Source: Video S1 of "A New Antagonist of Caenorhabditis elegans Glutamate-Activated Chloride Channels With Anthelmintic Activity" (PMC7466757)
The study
The authors test what doxepinone, a synthetic tricyclic compound, does to the movement and feeding of the nematode Caenorhabditis elegans, used as a model for parasitic worms, and look for the receptors it acts on.

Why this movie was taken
It belongs to the assays that characterise how the compound affects worms on a solid surface. Wild-type (N2) young adult hermaphrodites are on an agar plate containing 2.5 mM doxepinone; the text suggests about 60 min of exposure, but the caption does not give the time. Transmitted-light view from a digital camera, greyscale, single panel, no fluorescent marker. In this assay worms are prodded on the body with an eyebrow hair, avoiding the tips of head and tail; the dark rod that enters the view is presumably this hair. No untreated control is shown in this file. Frame interval and scale are not stated; no clock or scale bar is visible in the frames supplied.

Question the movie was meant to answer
On the drug plate, do the worms move by themselves, do they respond to prodding and in what way, and does their body posture or length change?

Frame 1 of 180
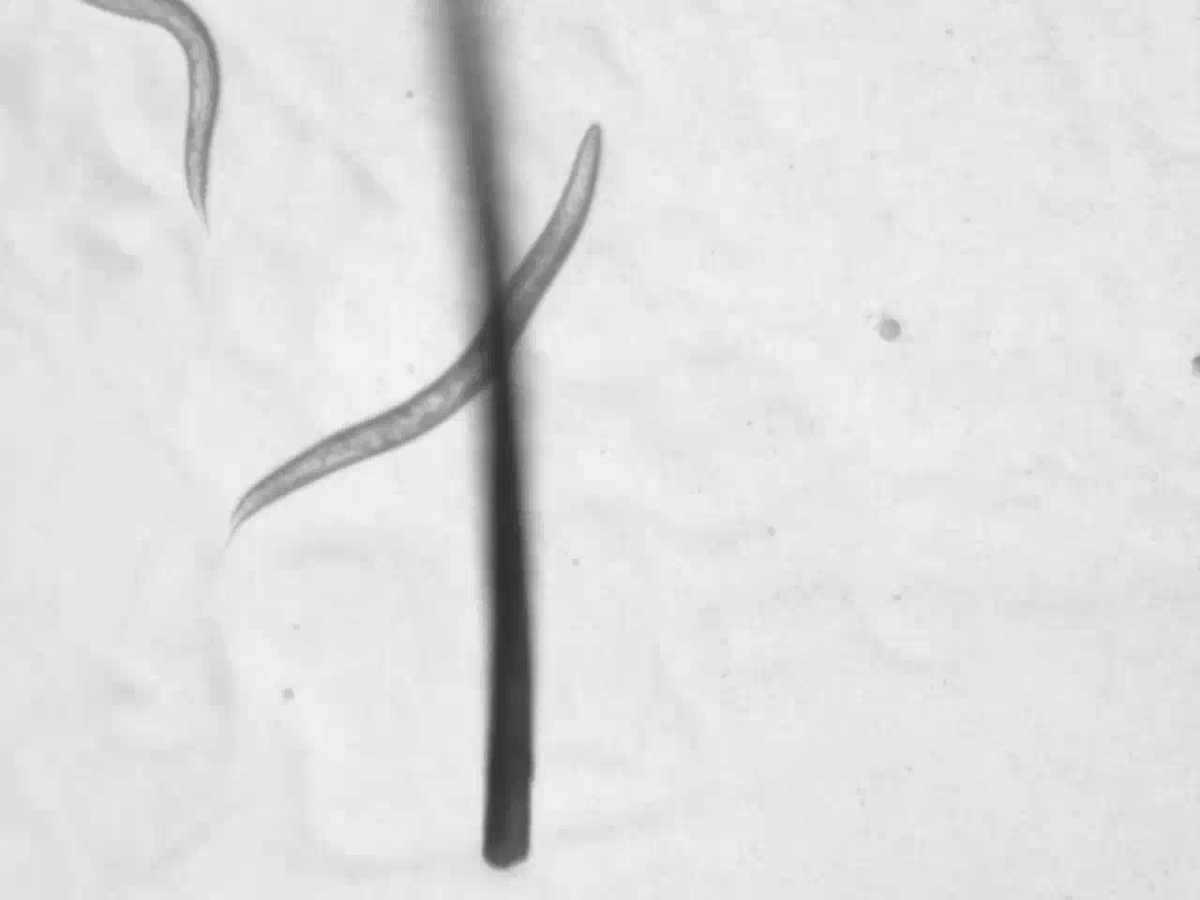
The nematode moves by bending a pressurised tube of cuticle with longitudinal body-wall muscles. In untreated C. elegans, cholinergic motor neurons contract the muscle on one side while GABA neurons relax the opposite side, and alternating dorsal and ventral bends travel along the body to push it over agar. Touch receptor neurons along the body, reporting through command interneurons, normally convert a touch on the front half into backing and one on the rear half into forward escape. Prodding therefore probes the whole route from sensation to muscle, and can show whether a still worm is unable to move or only not starting to. Body shape adds another clue: strong cholinergic agonists such as levamisole shorten and stiffen worms, whereas loss of excitation tends to leave them slack.

Here the central worm lies in a shallow S, its blunt head and finely tapered tail both extended, with no coil and no obvious shortening, though its resting length is unknown. That curve could be a wave in progress or one frozen in place; a single frame cannot tell. The hair crosses the mid-body, but contact is uncertain because it may be above the worm. A second worm, only its tapering rear visible, holds a sharper bend.

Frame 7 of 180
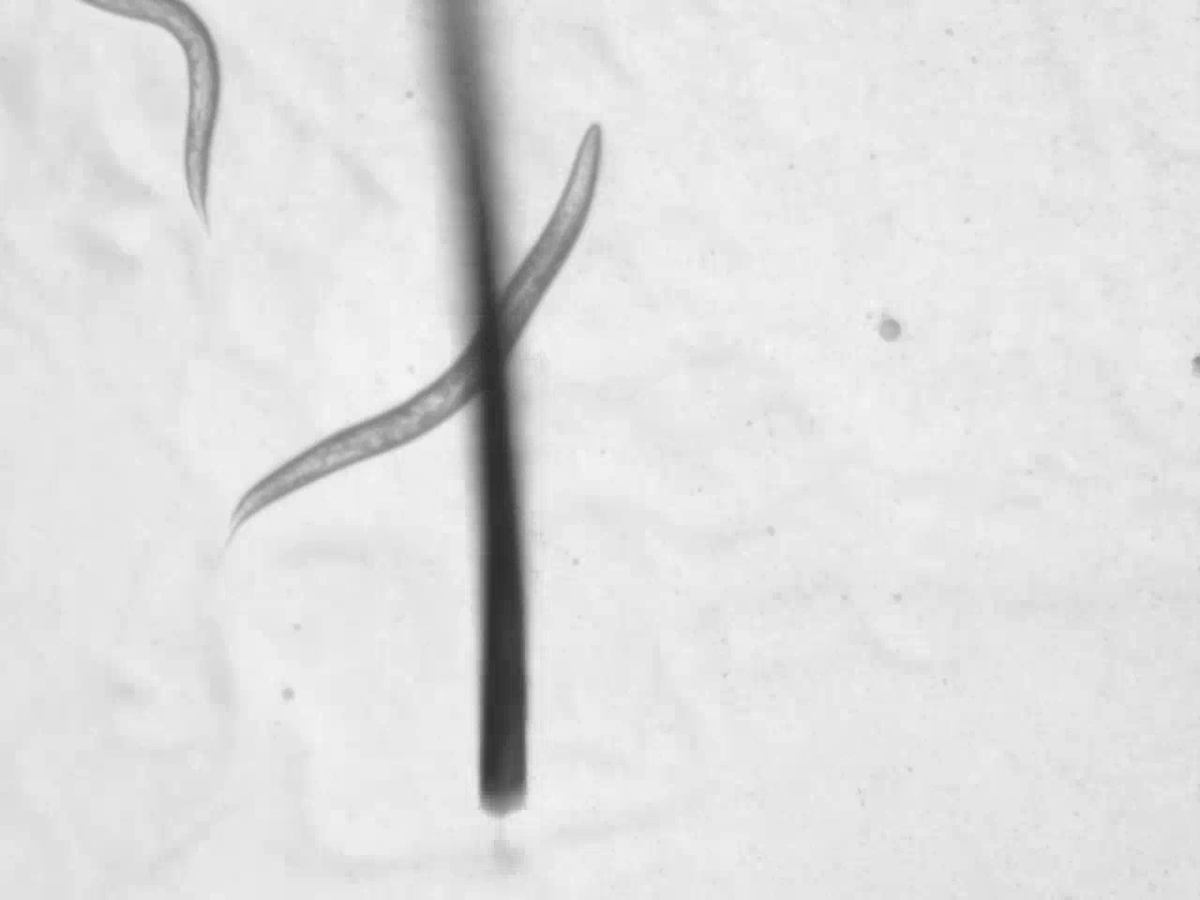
Both worms hold their posture while only the hair moves, so no bending wave is being sent along either body in this short stretch. The central worm keeps the same shallow S from head to tail tip, and the second worm keeps its sharper bend. The hair draws back and shifts slightly across the mid-body without dragging or denting the worm, which makes it more likely that it is passing above the cuticle than pressing on it. The touch receptors have therefore probably not been properly stimulated, and this is not yet a failed response to touch.

The still head is suggestive, because untreated worms usually keep making small, quick nose swings even when the body pauses. But the frame interval is unknown, and six frames may cover only a fraction of a second, so a brief pause would look the same as drug-induced immobility. Neither worm shortens or slackens visibly.

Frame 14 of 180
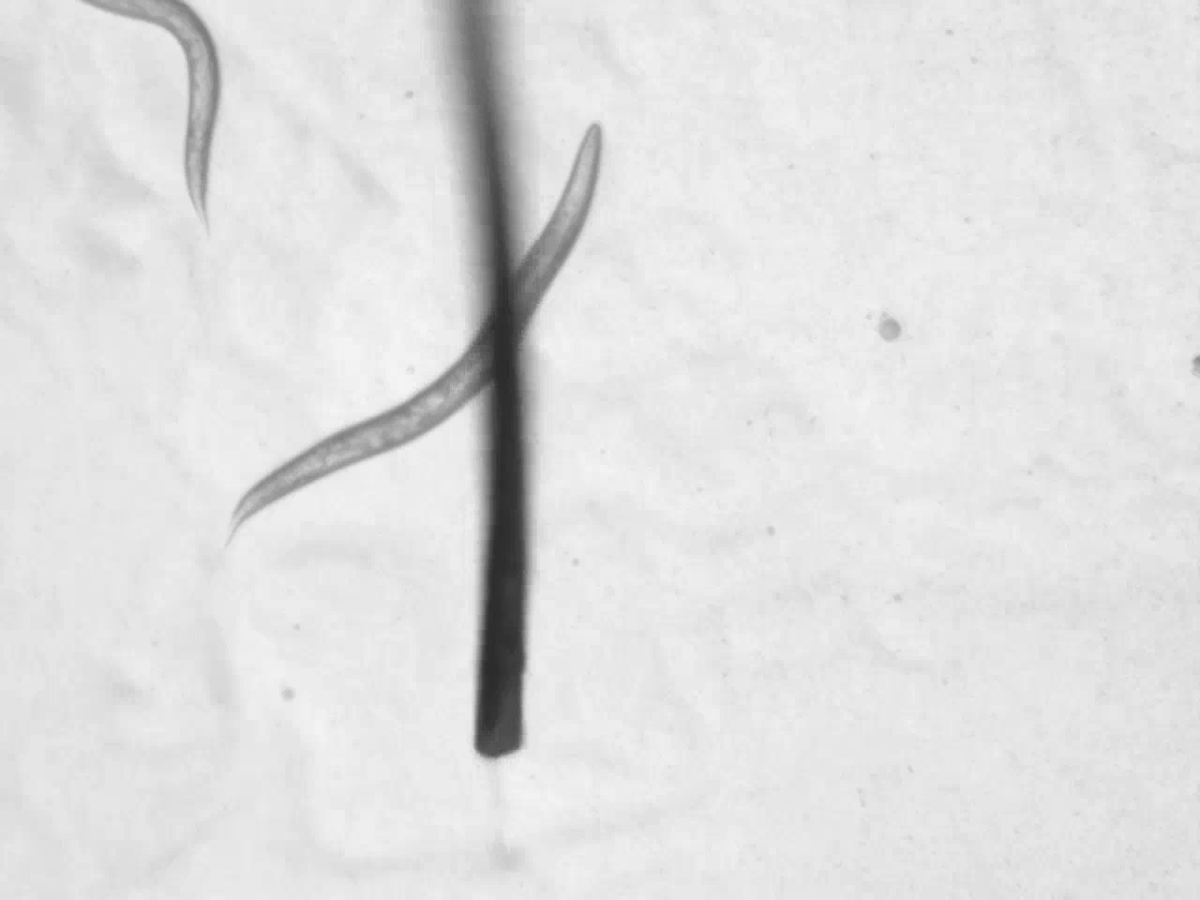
Neither worm has started a wave of bending. The central worm's head, mid-body flanks and tail tip keep their curves, and the second worm, which the hair has not reached, keeps its sharper bend. Two animals still at once makes a coincidental pause slightly less likely and a shared cause such as the drug more likely, but the unknown frame interval still limits this.

A held curve need not mean contracted muscle. On agar, the thin water film presses a worm to the surface, so a limp worm could keep the shape of its last bend as well as one with sustained muscle tone. The absence of visible shortening argues against strong whole-body contraction developing during this interval, but not against steady tone.

The hair retracts further and its tip sharpens, probably as it is lowered toward the agar, yet the body is not displaced. A clear touch has still not been delivered, so responsiveness remains untested.

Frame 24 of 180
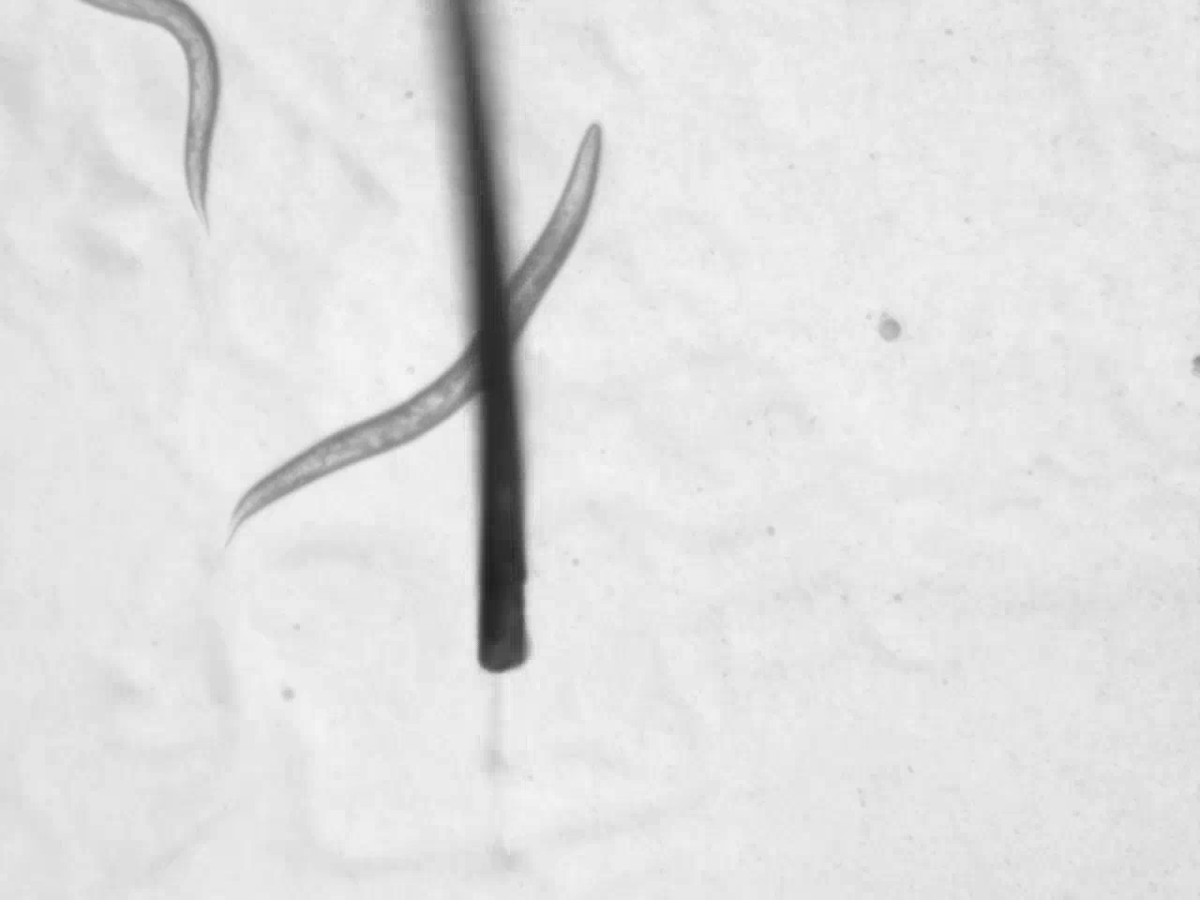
Neither worm starts a bending wave or a head swing. The central worm keeps the same curve, length and width on both sides of the hair, and the second worm keeps its bend. This longer stillness in both animals strengthens the case for a shared block on spontaneous movement, though without a time scale it is not proof.

The hair pauses, then draws back more quickly, leaving a faint line on the agar behind its tip. The tip is therefore probably scraping the surface, while the blurred shaft slopes up over the mid-body. The body neither indents nor shifts with it. In untreated worms, touch receptor neurons signal through MEC-4 channels, which respond to changing skin indentation and adapt quickly, so a hair passing above the cuticle would barely excite them. The scraping might send weak vibration through the agar, but failing to answer that says little about whether the touch circuit or the muscle still works.

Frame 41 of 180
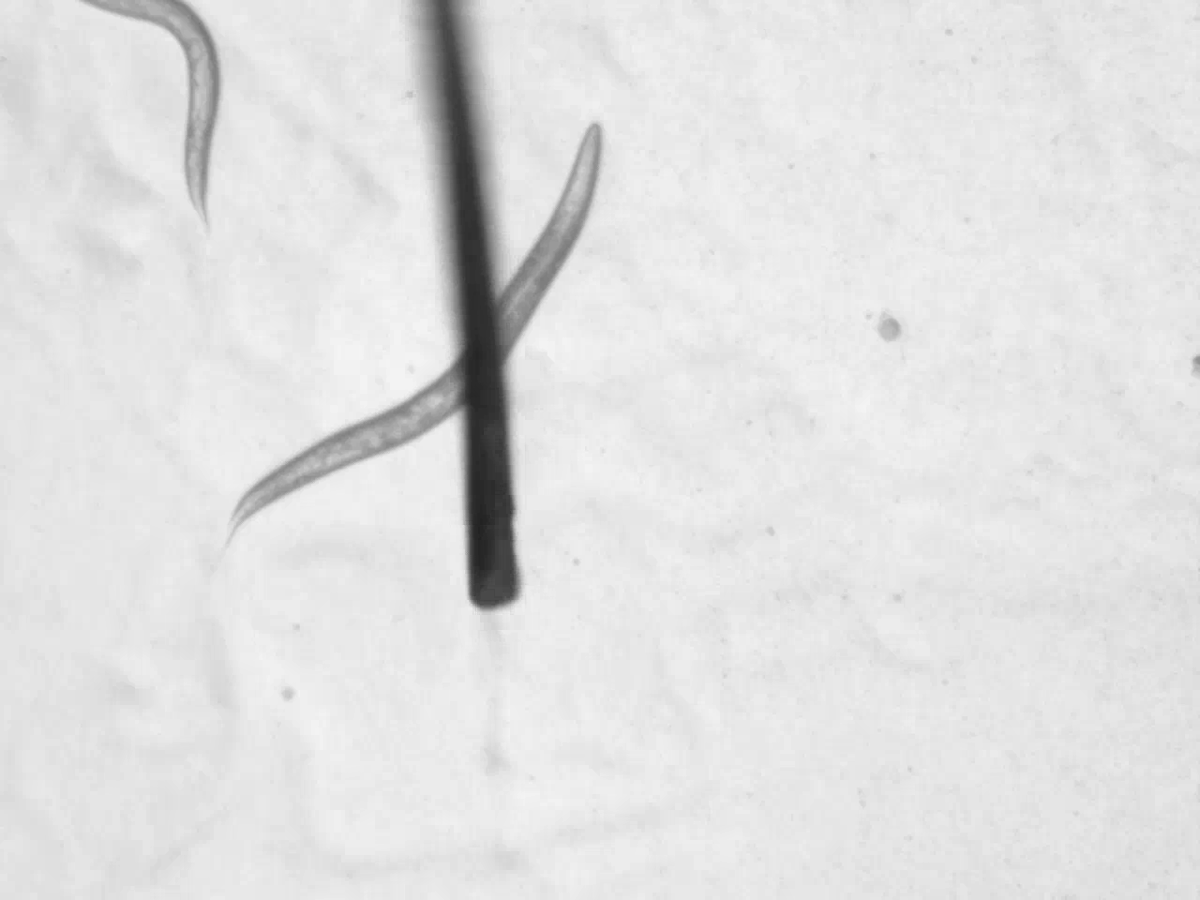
Neither worm generates a bending wave or a head swing, and no slow change in muscle tone shows: the central worm keeps its curve, length and width, and the second worm keeps its sharper bend. Stillness lasting through 41 frames fits a drug-induced loss of spontaneous movement better than two coincidental pauses, but the missing time scale and control still prevent a firm conclusion.

The hair retracts in small, halting steps and shifts slightly tailward over the mid-body, again without dragging or indenting it, so the touch response remains untested. Its tip is now nearer the flank. Where it lands will matter: in untreated worms, the ALM and AVM neurons sense the front half and PLM the rear, and their fields meet near mid-body. A touch there could drive opposing backward and forward commands, making the direction of any response harder to interpret than whether the worm responds at all.

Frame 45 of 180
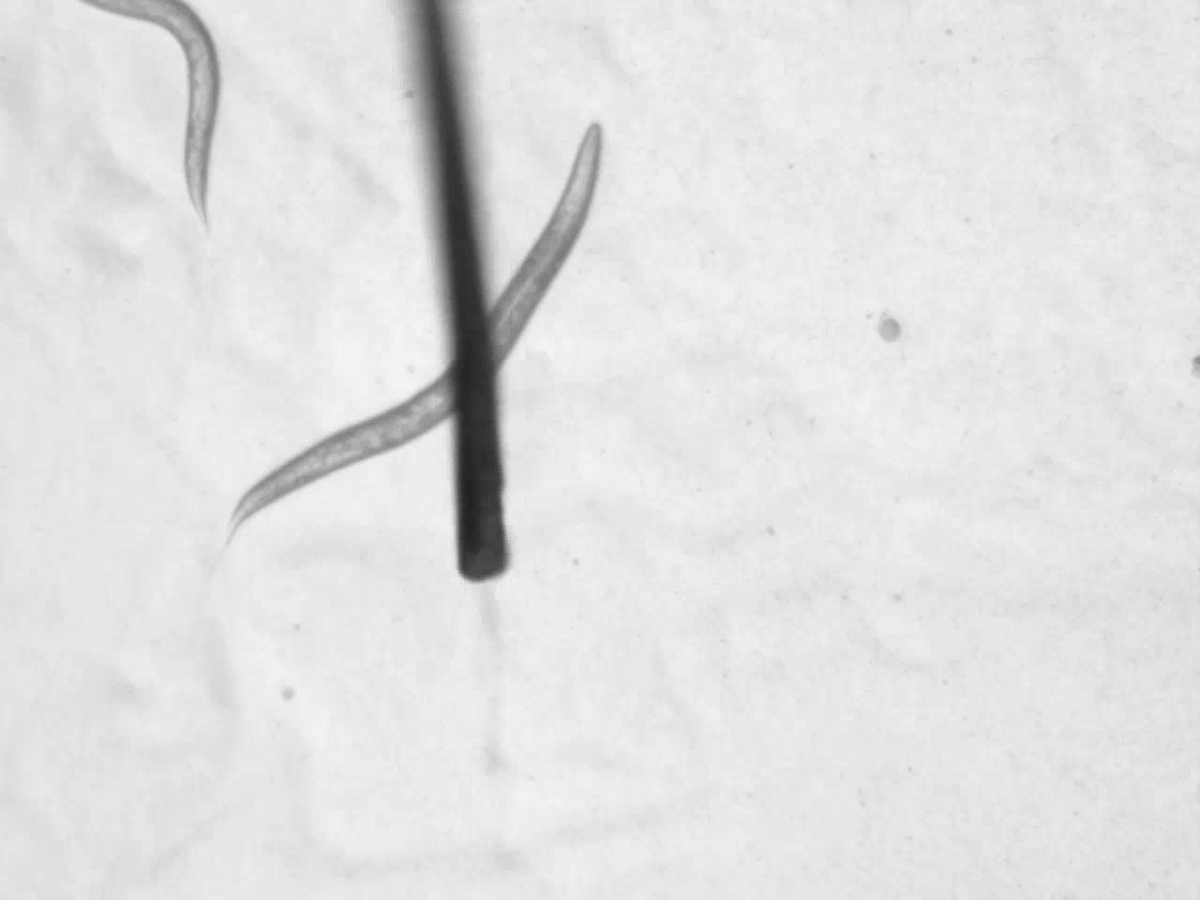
Neither worm moves by itself or changes posture over these four frames. The central worm's nose, visible flanks and tail tip stay in place, and the second worm keeps its bend. There is also no local twitch or flicker along the exposed body, so the visible muscle shows no sign of uncoordinated firing. That fits motor output that is quiet or held steady, but it cannot separate slack muscle from constant tone.

The hair rests briefly, then draws back again and slides slightly tailward across the mid-body. The worm neither follows it nor kinks where they cross, as a body pressed by the shaft probably would. The touch receptors have therefore still had no clear stimulus, and the lack of an escape response remains uninformative about sensation or the ability to contract.

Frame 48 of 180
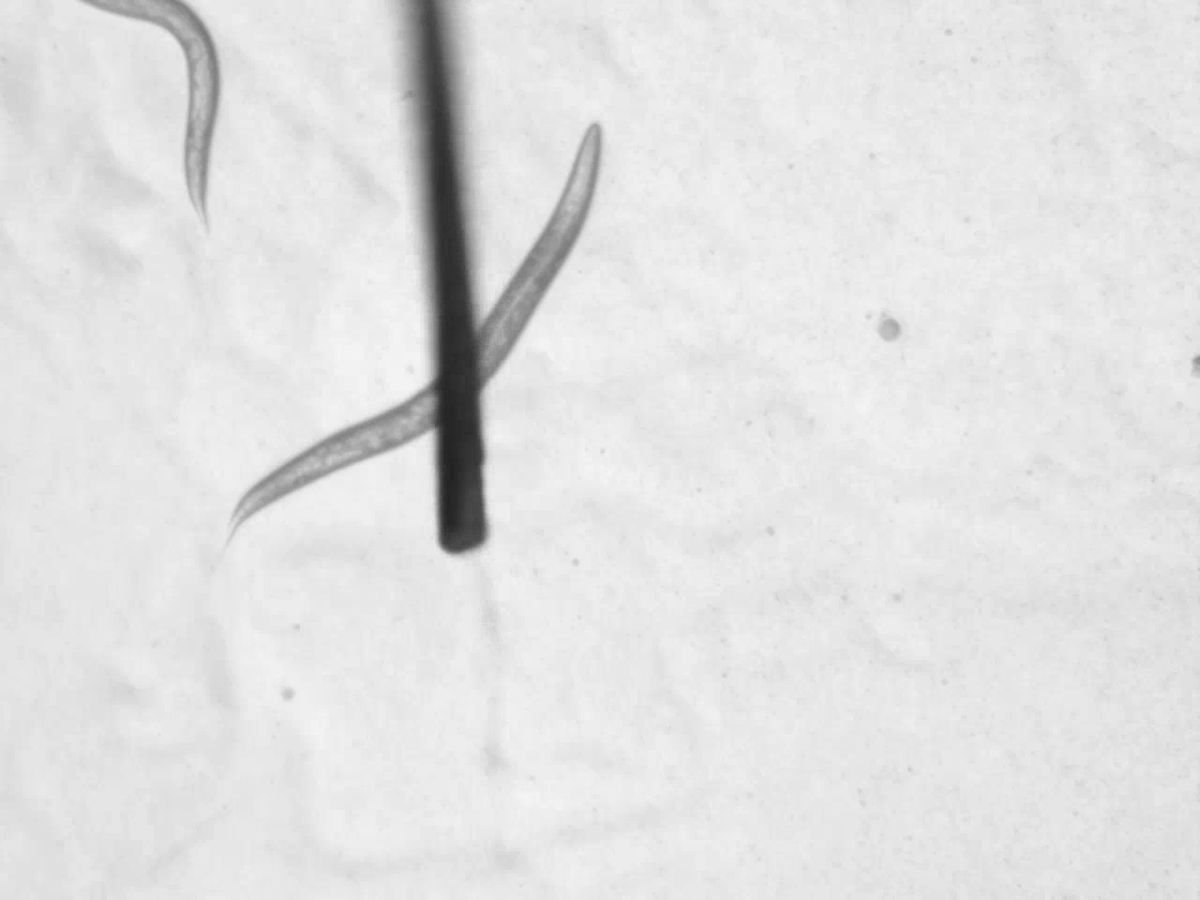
Neither worm produces a bend, head swing or twitch. The central worm's nose, curve and tail tip stay in place while the hair, after resting, draws back and slides further tailward, and the second worm keeps its bend.

The shift does uncover a strip of mid-body on the head side that the shaft had been hiding. Its cuticle runs in a smooth line with the rest of the flank, with no dent or kink. A worm's pressurised body springs back quickly after light pressing, so this cannot rule out earlier contact, but it agrees with the shaft having passed above the animal. The newly exposed muscle also shows no local contraction, so the hidden segment was probably as quiet as the rest.

Without clear skin indentation, the touch neurons probably still have little to report. The stillness therefore continues to describe spontaneous movement only, not the worm's ability to respond.

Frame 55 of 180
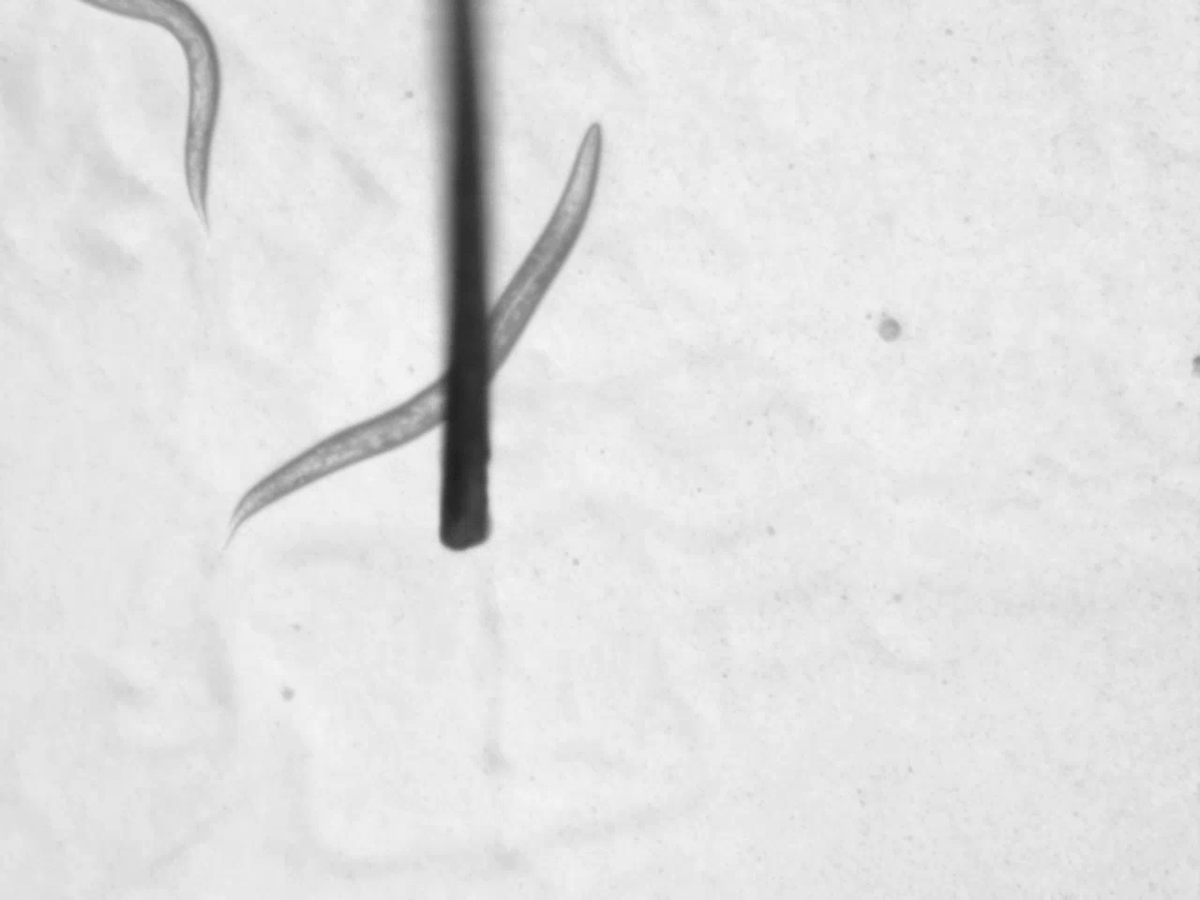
Neither worm starts a bend, head swing or twitch. The central worm keeps its nose, flanks and tail tip in place, and the second worm holds its sharper bend, so motor output still shows no spontaneous change.

The hair now tilts about a nearly stationary tip, probably resting on the agar beyond the worm, and its shaft swings slightly headward across the mid-body. This reverses the earlier tailward slide and uncovers a strip on the tail side, where the cuticle is again smooth and the visible muscle shows no local contraction.

A shaft pressing firmly would be expected to pull the body sideways or indent it, whether the muscle were slack or tense. The lack of either supports passage above the worm, although very light contact cannot be excluded. Probably, then, neither the front nor the rear touch neurons have received an adequate stimulus, and responsiveness remains untested.

